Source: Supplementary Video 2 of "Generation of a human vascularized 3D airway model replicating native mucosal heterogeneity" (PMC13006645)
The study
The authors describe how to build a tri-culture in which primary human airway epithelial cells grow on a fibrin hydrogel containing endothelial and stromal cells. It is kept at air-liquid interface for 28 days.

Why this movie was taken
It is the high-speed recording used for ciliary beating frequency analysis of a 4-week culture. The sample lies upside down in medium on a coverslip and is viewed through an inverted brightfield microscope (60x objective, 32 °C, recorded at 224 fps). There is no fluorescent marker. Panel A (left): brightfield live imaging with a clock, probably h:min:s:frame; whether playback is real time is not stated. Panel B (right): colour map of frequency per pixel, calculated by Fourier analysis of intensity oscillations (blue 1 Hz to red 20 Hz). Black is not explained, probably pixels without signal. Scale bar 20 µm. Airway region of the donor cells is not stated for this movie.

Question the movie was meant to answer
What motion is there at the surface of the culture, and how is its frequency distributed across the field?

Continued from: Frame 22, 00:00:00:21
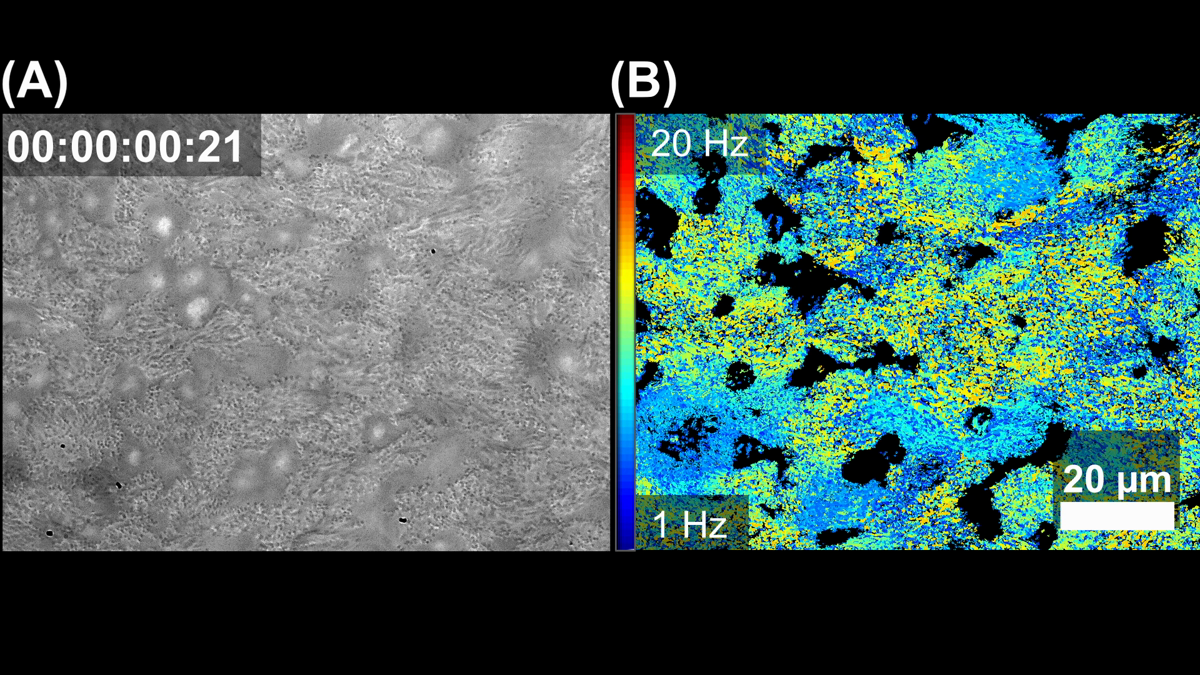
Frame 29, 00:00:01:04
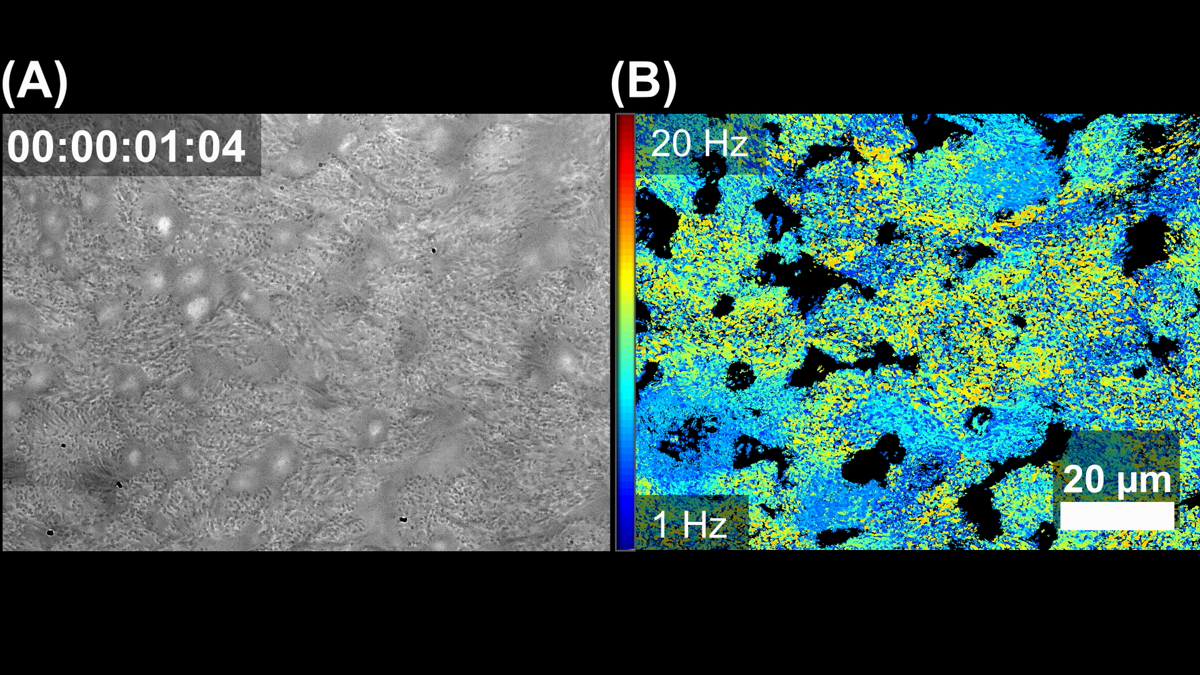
The multiciliated cells keep cycling through their postures without tiring or drifting. Below the elongated bright body, cilia break into denser dots and short marks, then show as shafts again in several later counts before shortening once more. The bare patch beneath them stays smooth, further supporting a top without moving cilia.

Up and to the right of the centre, the oblique shafts come back at 01:00 and 01:03 along the same axis, but now they have loosened. The arrangement there has repeated best every three counts since the start. If each return is one beat, that is about 8 Hz; skipped beats would make it faster, and the map locally mixes slower and faster values with few near 8.

The clock has now passed from 00:23 to 01:00, so it runs at 24 counts per second. If it is real time, repeats after two and seven counts below the elongated body mean roughly 10–11 Hz, matching the map there, and flat–upright–flat in two counts is most of a whole beat. Beats above 12 Hz would be undersampled here, so the 224 fps recording is needed to settle frequency.

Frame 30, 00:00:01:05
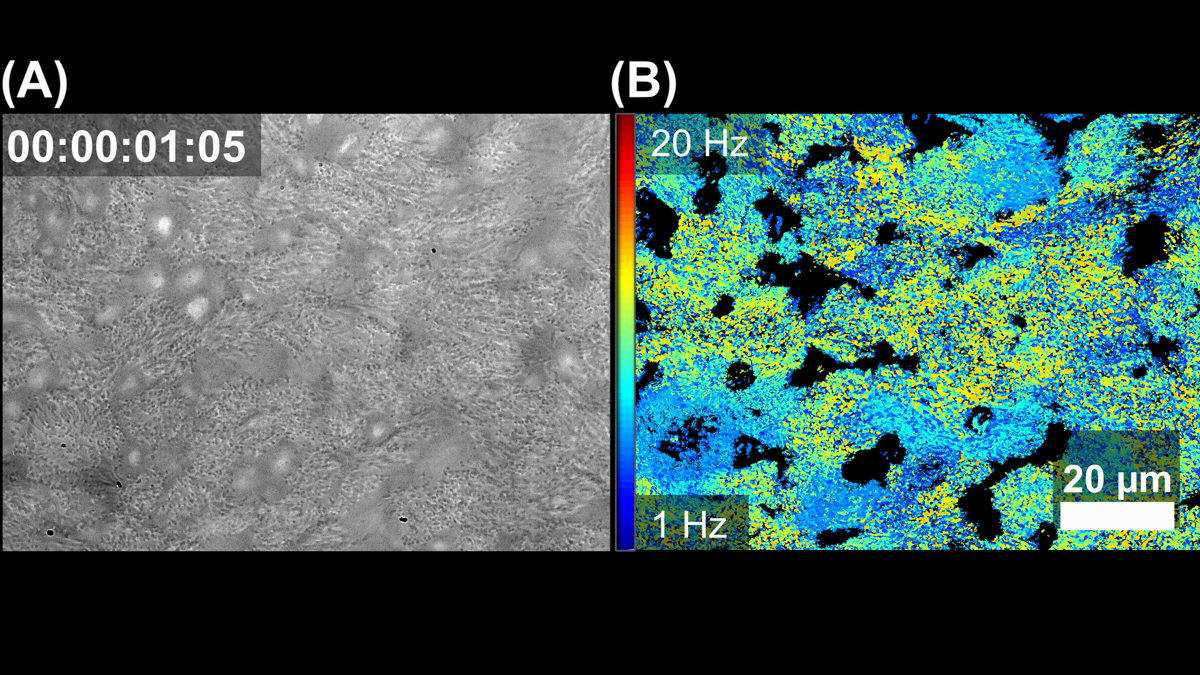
The multiciliated cells show oblique shafts again up and to the right of the centre: loosened one count ago, they now sweep as a broad fan of long, curved shafts along much the same slanted axis. This further supports a stable beat axis. The arrangement resembles that at 01:02, three counts ago, more than the one at 01:03, so the three-count rhythm holds, about 8 Hz if the clock is real time and no beats are missed. Cilia there probably lie over at more than one phase of the beat, so seeing shafts twice within three counts does not mean a faster rhythm.

Farther left, a cell whose cilia were clustered dots now also fans some of them out as shafts, while just below it many remain dotted. Agreement in posture is therefore still local. The bare patch on the central mapped gap stays smooth and is now more sharply outlined, with dots and short shafts confined to its border.

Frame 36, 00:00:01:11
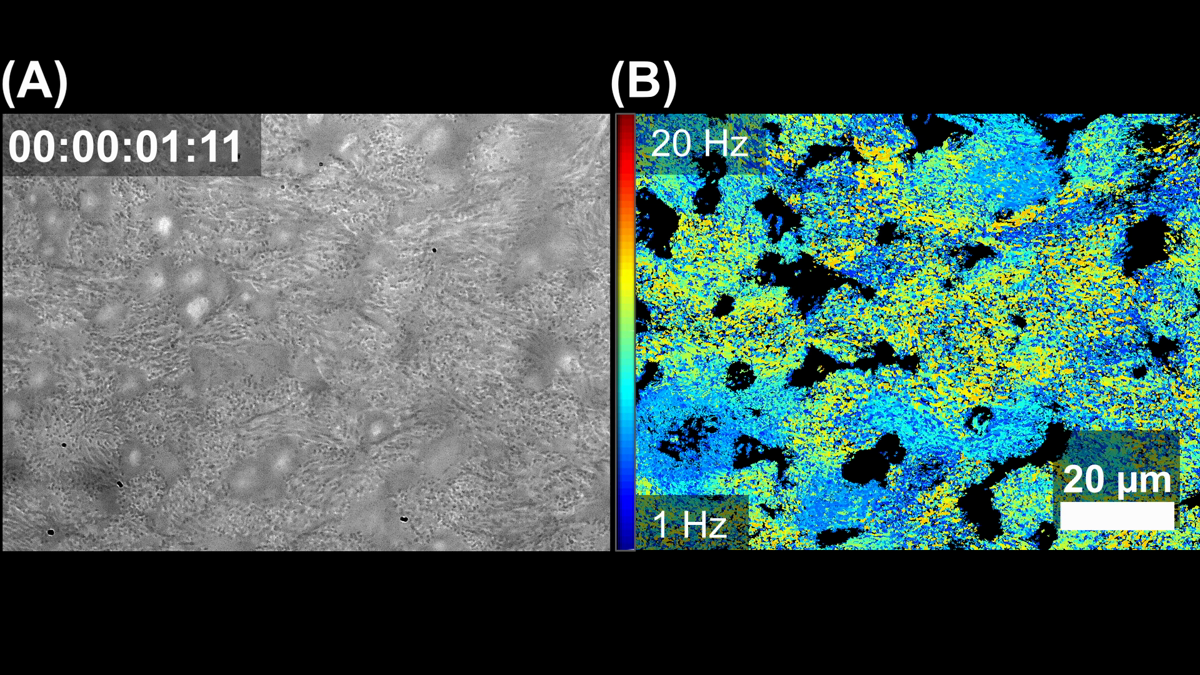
Two neighbouring groups of ciliated cells keep different time. Below the bright oval body near the top edge, cilia lie as shafts at 01:05–01:06, break into bristles and dots, lie down again at 01:09–01:10 as nested curves, then shorten once more. Each arrangement closely resembles the one four counts earlier, so the cycle is about four counts, or 6 Hz if the clock is real time, and the group falls on one of the map's uniform slow patches, at about 6–8 Hz.

Just below, oblique shafts stand out at 01:05–01:07, again at 01:09 and moderately at 01:11. Shafts are thus visible at several phases, and their arrangement does not repeat after two counts. Over the record so far it repeats best after three, about 8 Hz, although less clearly in these last counts; skipped beats could hide a faster rhythm. The two groups therefore probably do not share one metachronal wave, which needs a common frequency.

The bare patch on the central mapped gap is brushed by shafts at 01:08 but clears again.

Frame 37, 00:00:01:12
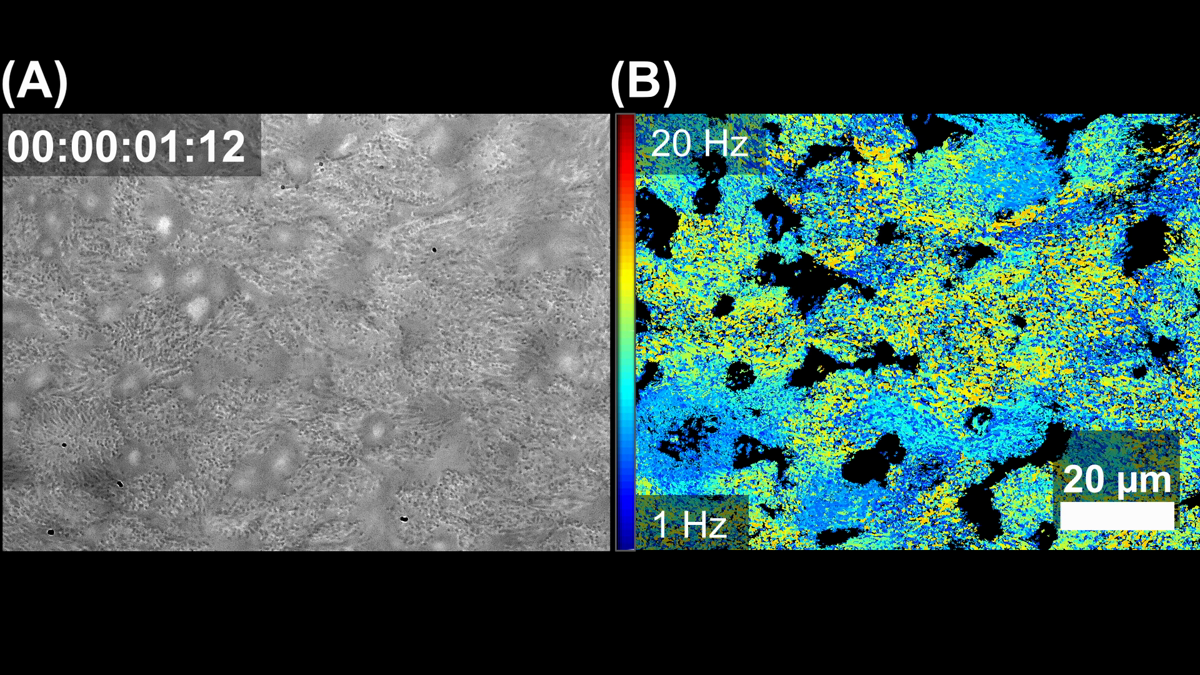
The multiciliated cells next to the elongated bright body have raised many of their cilia together. Just below it, loose dots and nearly flat streaks have become a dense field of dots about 14 µm across, probably one or two cells, as if most shafts now stand nearly end-on. At this field's lower and right margins, shafts splay obliquely, whereas one count ago those along the bare patch's upper rim lay almost flat. A single axis for the whole field may therefore be too simple here. Neighbouring cells with different axes, or outward-leaning cilia on a domed cell top, would fit. A sideways recovery sweep is a weaker explanation, because high-speed recordings found that human airway cilia beat forwards and backwards in nearly one plane (PMC3555703).

Among the bright bodies, one that was veiled has become distinct without moving, consistent with cilia swinging off it or out of focus. The bare patch on the central mapped gap stays largely smooth.

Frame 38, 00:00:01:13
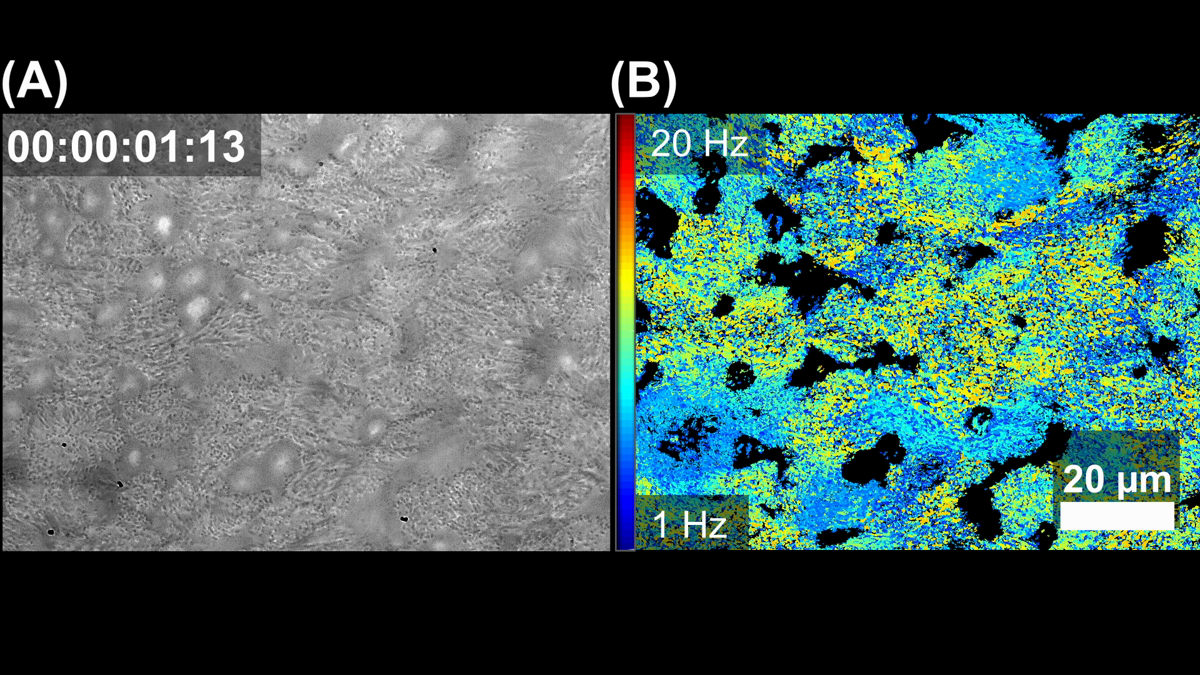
The ciliated group below the bright oval body near the top edge has returned on schedule: its cilia have gone from dots to curved rows of shafts, as at 01:05 and 01:09. Three appearances four counts apart strengthen a regular rhythm there, about 6 Hz if the clock is real time, close to the slow patch on the map. A beat near 18 Hz would give the same spacing, but the map argues against it.

Beside the elongated bright body, much of the upright field has tipped over within one count. Dots give way to slanted, nearly parallel shafts to its right, while some remain dotted beneath it. This group repeats best after two and seven counts, which suggests 10–11 Hz, so upright to flat in about 42 ms would be a little under half a beat. The bare patch below now looks broader and clearer, so its border cilia have probably swung off it or out of focus.

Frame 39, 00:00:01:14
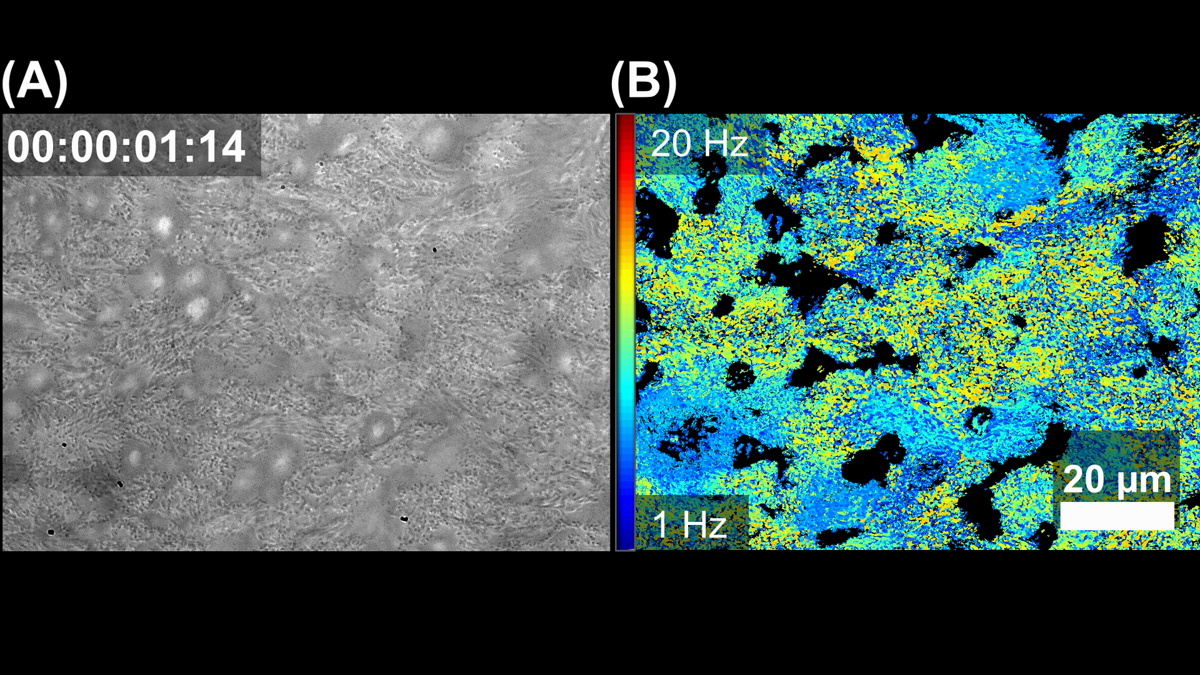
The ciliated cells continue their swings, and the group below the bright oval body near the top edge is again on time: its curved rows have broken into dense dots and short bristles, just as they shortened one count after lying flat at 01:10. That supports the four-count rhythm there, about 6 Hz if the clock is real time.

Just beneath, blurred cilia have resolved into slender oblique shafts, three counts after their appearance at 01:11. That fits the three-count rhythm of this group, about 8 Hz at face value. Four against three counts means that the two neighbouring groups keep different rhythms, although skipped beats leave the true rate of the faster one uncertain.

Several rounded bodies, including those in the bright cluster, now stand out with smooth surrounds, without having moved. Because the map shows oscillation around many of them, cilia have probably swung aside or out of focus there. The bare patch on the central mapped gap stays smooth, still fitting a top without moving cilia.

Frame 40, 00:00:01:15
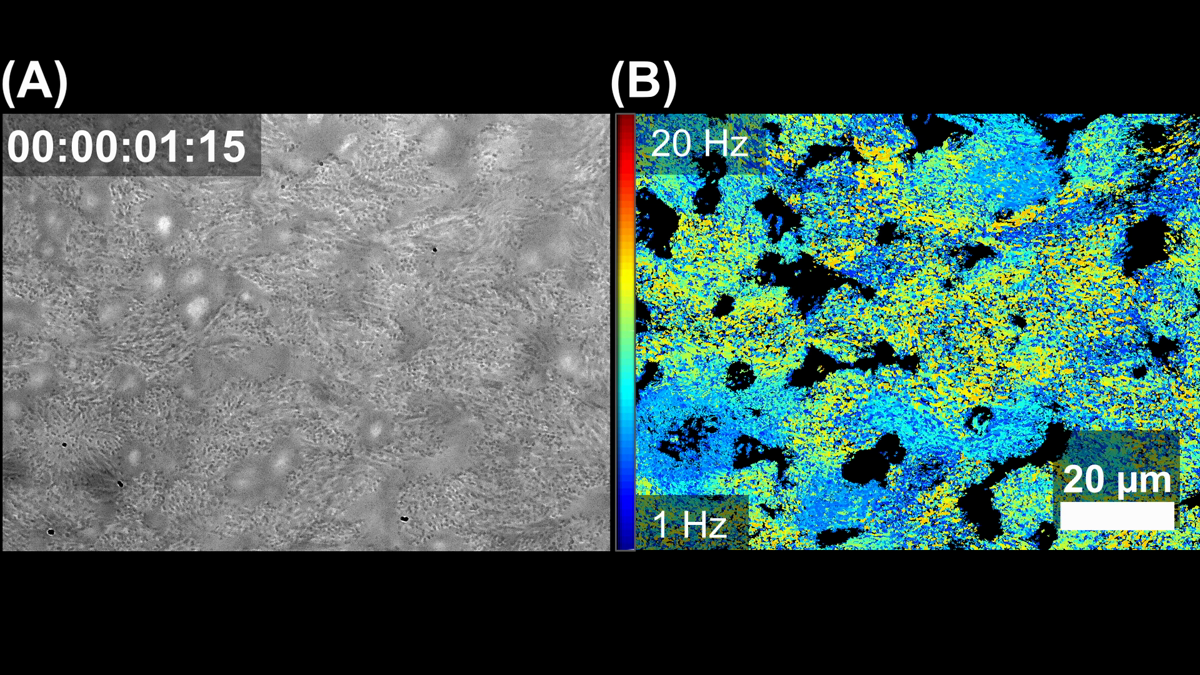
The ciliated cells around the centre have brought many cilia back into near-upright postures: blurred, smooth-looking surface there has filled with sharp dots within one count, while the bodies below stay put. The same happens around several rounded bodies, whose smooth surrounds are partly veiled again, supporting cilia that swing aside and return.

Right of the centre, a smooth patch shrinks as dots crowd in from both sides, leaving a narrow bare core. It roughly matches a small gap in the map, so probably only that core lacks moving cilia. The bare patch on the larger central gap again stays smooth.

The oblique shafts persist into a second count, now longer and sharper along the same axis, and they closely repeat their arrangement at 01:12, three counts ago. One count is a third of that cycle, so cilia could still be lying over. Below the bright oval body, cilia stand mostly as rows of dots with some shafts, much as at 01:11, so the four-count rhythm holds.

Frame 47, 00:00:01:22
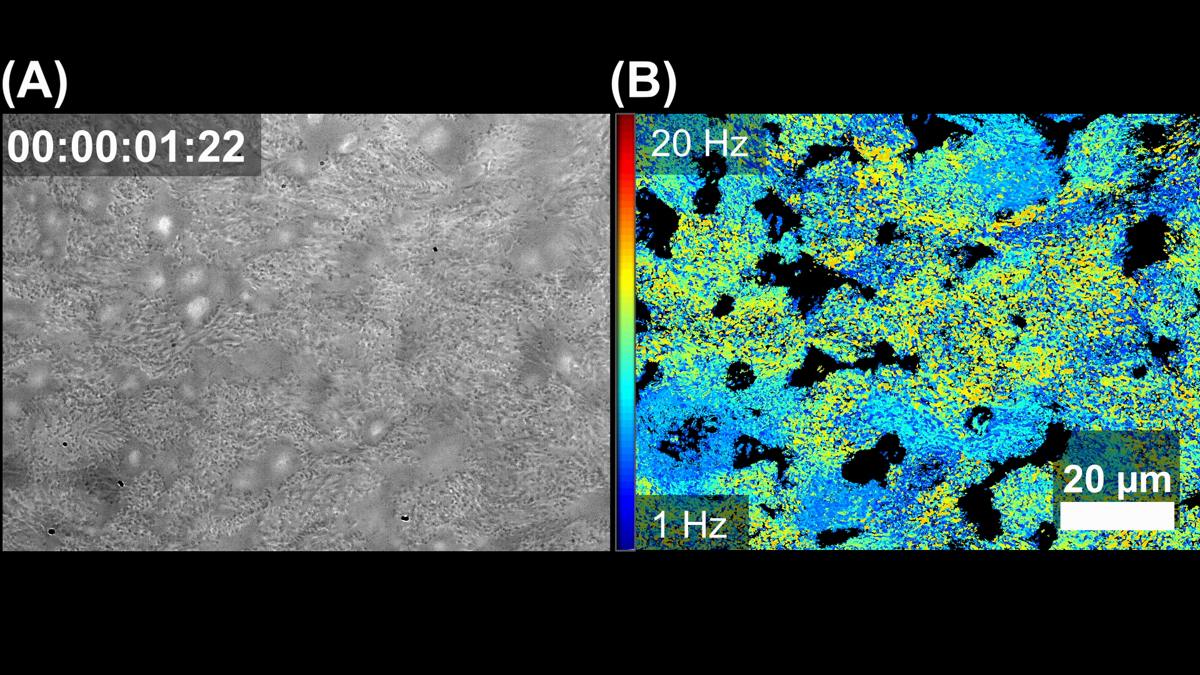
The ciliated cells keep repeating their strokes, and the cells just below the elongated bright body show the cycle best. Their cilia lie as parallel shafts at 01:20, stand up as dense dots at 01:21 and fan out as shafts again at 01:22. This repeats the flat–upright–flat sequence ending at 00:21. The group repeats after two, seven and nine counts but not after four, as a beat of 10–11 Hz would if the clock is real time. Two counts (83 ms) are therefore most of one whole beat rather than half a beat near 6 Hz.

Up and to the right of the centre, the smooth area beside a rounded body clears at 01:17 and is veiled again at 01:18. It shows no four-count rhythm like that of the slow group below the oval body, so the cilia that cover it probably beat faster. The oblique shafts nearby return along their usual axis at 01:20, three counts after 01:17.

The bare patch on the central mapped gap stays smooth through all of this, still best explained by a top without moving cilia.

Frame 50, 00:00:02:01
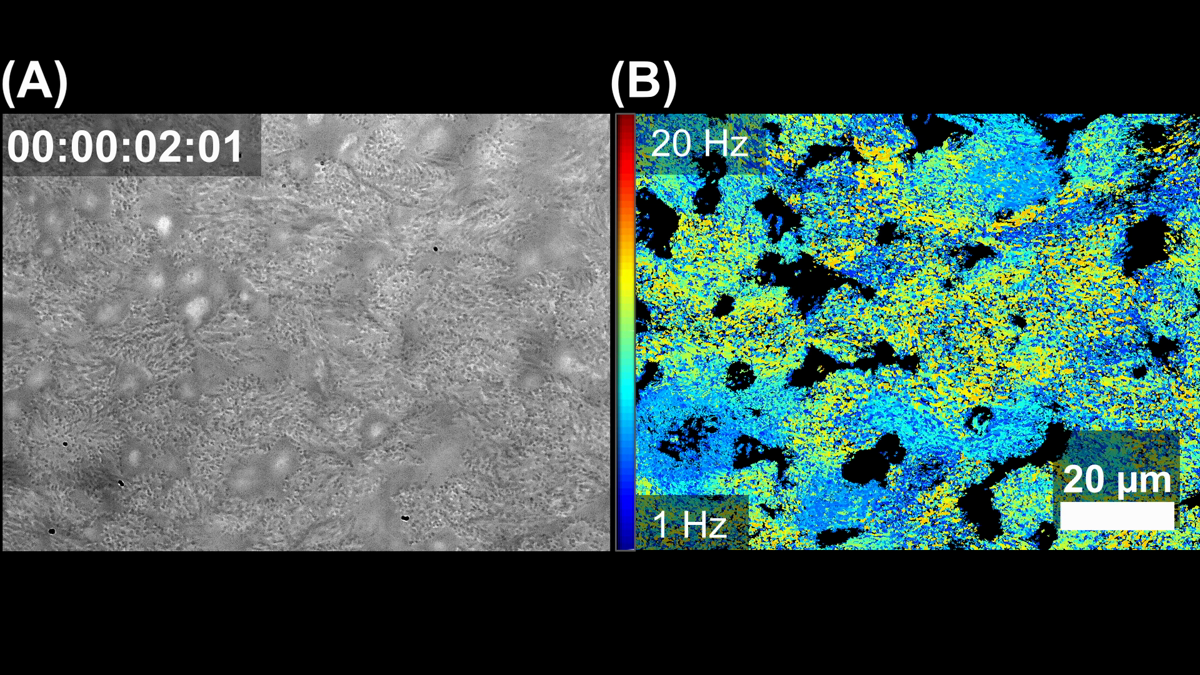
The ciliated cells beat on, and where two groups meet their stroke axes visibly differ. Beneath the elongated bright body, shafts now splay from a narrow seam, one set slanting down to the left, the other running down and to the right above the bare patch. One count ago the same area held mixed short streaks and dots. The seam is probably a border between cells whose basal bodies point differently: the streaks on its two sides have differed in axis by roughly 25° at nearly every count so far. Cilia leaning off a domed top could look similar.

Below the bright oval body near the top edge, cilia form nested curved rows again, twelve counts after 01:13. That fits three four-count cycles, about 6 Hz if the clock is real time, and each arrangement in between also resembled the one four counts before it.

To the right of the uppermost bright body, dots and short streaks have become long parallel shafts spanning roughly 20–25 µm, so probably several cells lean together. The bare patch stays largely smooth.

